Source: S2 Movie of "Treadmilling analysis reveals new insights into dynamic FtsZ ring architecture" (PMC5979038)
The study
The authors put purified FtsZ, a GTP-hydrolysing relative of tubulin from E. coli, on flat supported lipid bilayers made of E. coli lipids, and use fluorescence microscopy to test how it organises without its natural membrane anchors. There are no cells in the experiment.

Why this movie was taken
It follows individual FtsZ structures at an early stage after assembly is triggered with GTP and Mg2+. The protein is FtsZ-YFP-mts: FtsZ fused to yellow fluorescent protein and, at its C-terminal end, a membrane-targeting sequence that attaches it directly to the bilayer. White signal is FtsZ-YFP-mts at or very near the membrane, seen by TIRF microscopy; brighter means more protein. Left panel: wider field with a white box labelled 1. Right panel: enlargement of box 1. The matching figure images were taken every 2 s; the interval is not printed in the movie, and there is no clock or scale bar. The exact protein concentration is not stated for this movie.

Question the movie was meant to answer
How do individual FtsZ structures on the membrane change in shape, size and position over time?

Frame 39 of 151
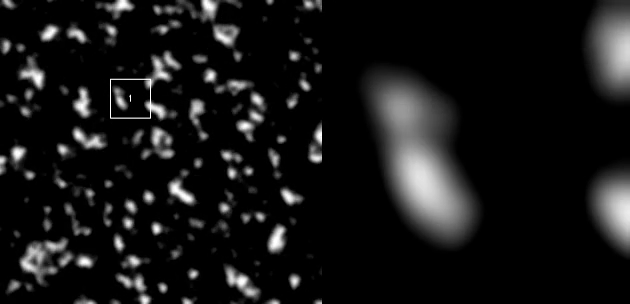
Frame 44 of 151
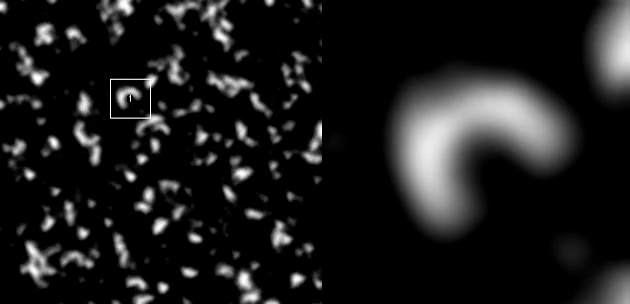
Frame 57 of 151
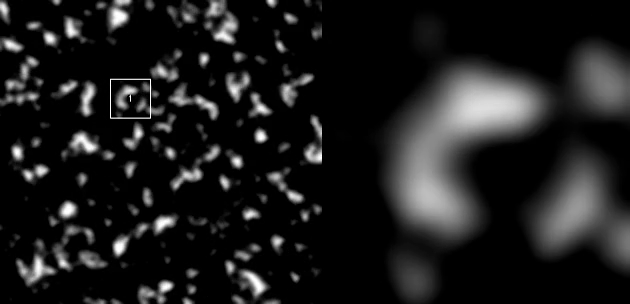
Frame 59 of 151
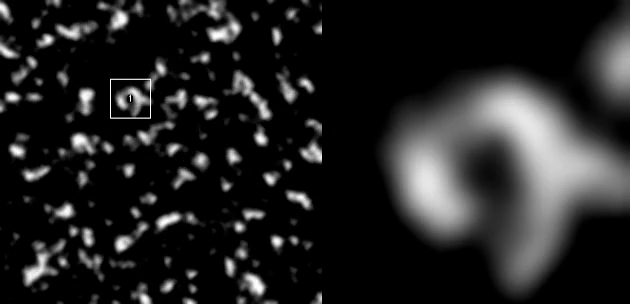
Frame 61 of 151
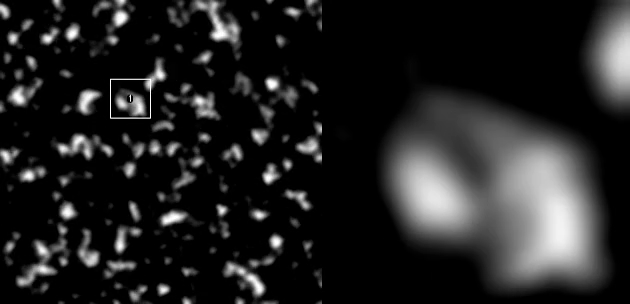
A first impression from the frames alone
A short FtsZ rod lengthens along a curve through hook and horseshoe stages into a closed ring. Seen: a straight two-part body (39), a hook (43-44), a horseshoe (48), a wide arch (52), and a ring with a dark centre and continuous though uneven signal (56). It breaks by the next frame. Established: FtsZ filaments are intrinsically curved. Inference: ring formation here starts from one growing curved bundle rather than from a condensing network, so FtsZ with a membrane anchor appears sufficient for closure. Closure for a single frame also suggests that joined ends are not automatically stabilised.

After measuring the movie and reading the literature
FtsZ arc grows, bends and briefly closes
On an artificial membrane, a short rod of the bacterial division protein FtsZ grows into an arc that bends open and shut and, for one frame, looks like a closed but patchy ring, an event the authors already show in their Fig 1B.

Limits first. This is one hand-picked event. No second rod-to-ring sequence was tracked, and bonds between ends cannot be seen here. One test went against my first reading and changed it.

The sequence is real in 1 of 1 boxed event. A two-part rod (39) becomes a hook (42-46), a horseshoe (47-48), an open arch (49-54), a horseshoe (55), a ring (56) and separate pieces (57). The ring is also in the wide panel.

How does it close? From the joined rod to frame 47 the contour roughly doubles, from 129 to 258 pixels. It is then nearly steady to 53 at one threshold but still creeping up at another. Within that stretch the arc tightens (46-48) and opens (48-51) with little change in length. The approach to closure is different: from 53 to 55 length rises by about a third and curvature does not change. Then at 56 the fitted radius shrinks. So neither steady elongation nor bending alone describes it. Whether the added length is new subunits or an attached fragment is untested.

The ring at 56 is patchy, with seams at about a third to two fifths of peak signal. One seam was forming before closure. At 57 it has refilled and the right arm is cut off. Fainter enclosed shapes recur at 58, 59 and 61. A composite ring fits this better than one bundle sealing its ends, but does not prove it.

Could it be chance? Elsewhere in the field, holes are fewer than in random scatters and mostly last one frame, and strict horseshoes are no commoner than random. This movie therefore does not show that early arcs close more often than overlap would give. At the boxed site itself, arcs score in 11 of 12 frames, against at most 8 of 12 elsewhere. That supports continuity, but the site was selected.

Other movies: in S1, dark-centred circles found again at the next frame rise from 4% early to 31% and 56% later; early wild-type S5 gives 9-10%, and late GTPase-deficient S5 40%. S3 and S4 cannot test the sequence.

The paper already has all of this in outline. Fig 1B is the same event, and its legend names stepwise clockwise growth, flexibility, breakage and a ring of three short filaments. The text calls early closures highly unstable and says an anchor on FtsZ can replace FtsA. What is left is the order of length and curvature changes, seen once.

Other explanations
(1) One continuous bundle elongates until its ends join (first reader). For: length grows again by about a third in 53-55, just before closure, at unchanged curvature. Against: a seam forms in 54-55 and the ring is patchy; curvature also changes reversibly at 46-51. About 20%.
(2) Chance overlap of unrelated curved pieces. For: field holes are fewer than in a random scatter (0.28 v 0.98, 0.25 v 0.50 and 0.15 v 0.31 per frame at thresholds 50, 70, 90) and 84-95% of tracked holes last one frame; strict horseshoes are no commoner than random (0.15 v 0.12 per frame). Against, for this site: a looser detector scores the box in 11 of frames 47-58, while the best 12-frame window elsewhere scores 8 (398 and 318 detections at thresholds 60 and 80). The site was chosen by the authors, and the box was scored on the resized enlargement, so this is not a fair probability. The random model permits free overlap and so may overstate chance. About 10% for the sequence; it cannot be excluded for the final gap.
(3) Smoothing bridges gaps below resolution: can make frame 56 look complete but cannot make the sequence. About 5% as main cause.
(4) Condensing network: no network seen at this site; near 0.

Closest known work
Nearest: PMC5979038 (source, opened), same event; differs from the first reader in counting three short filaments.
PMC7320174 (opened, passages): same construct family; short curved filaments then closed circles for a His-tagged fusion, whose rings were static; no single-arc sequence in what I read.
PMC6016244 (opened, passages): dynamic FtsZ ring-like filaments on low-density ZipA; different anchor, no single-arc closure in what I read.
PMC6566678 (opened, passages): says FtsZ closes into rings on mica and on bilayers with an artificial anchor; its tightly bound filaments undulate without closing.
PMC2776577 (opened, passages): model of FtsZ curvature, flexibility and lateral attraction; theory and AFM.
Loose and Mitchison 2014 (PMC4019675): not opened; known only through citing papers.
Left as new: only the order of length and curvature changes in one event.

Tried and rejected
Rejected: closure by bending at settled length (my first reading). Length rises 253 to 337 px in 53-55 with curvature unchanged; over 44-55 curvature falls (log change -0.25) while length rises (+0.50). Rejected: 'fivefold growth', set by the threshold-dependent frame-40 dip. Corrected: horseshoes elsewhere 'persist 0%' came from a strict detector with 22 detections (0% at one frame, 4.5% at two); the looser one finds sites with up to 8 of 12 frames. Field counts found no excess of holes or strict horseshoes over random. Control: a related dark-centre detector finds persistent rings in late S1. Skeleton counts gave noisier lengths than path length. Handedness of other arcs not measured.

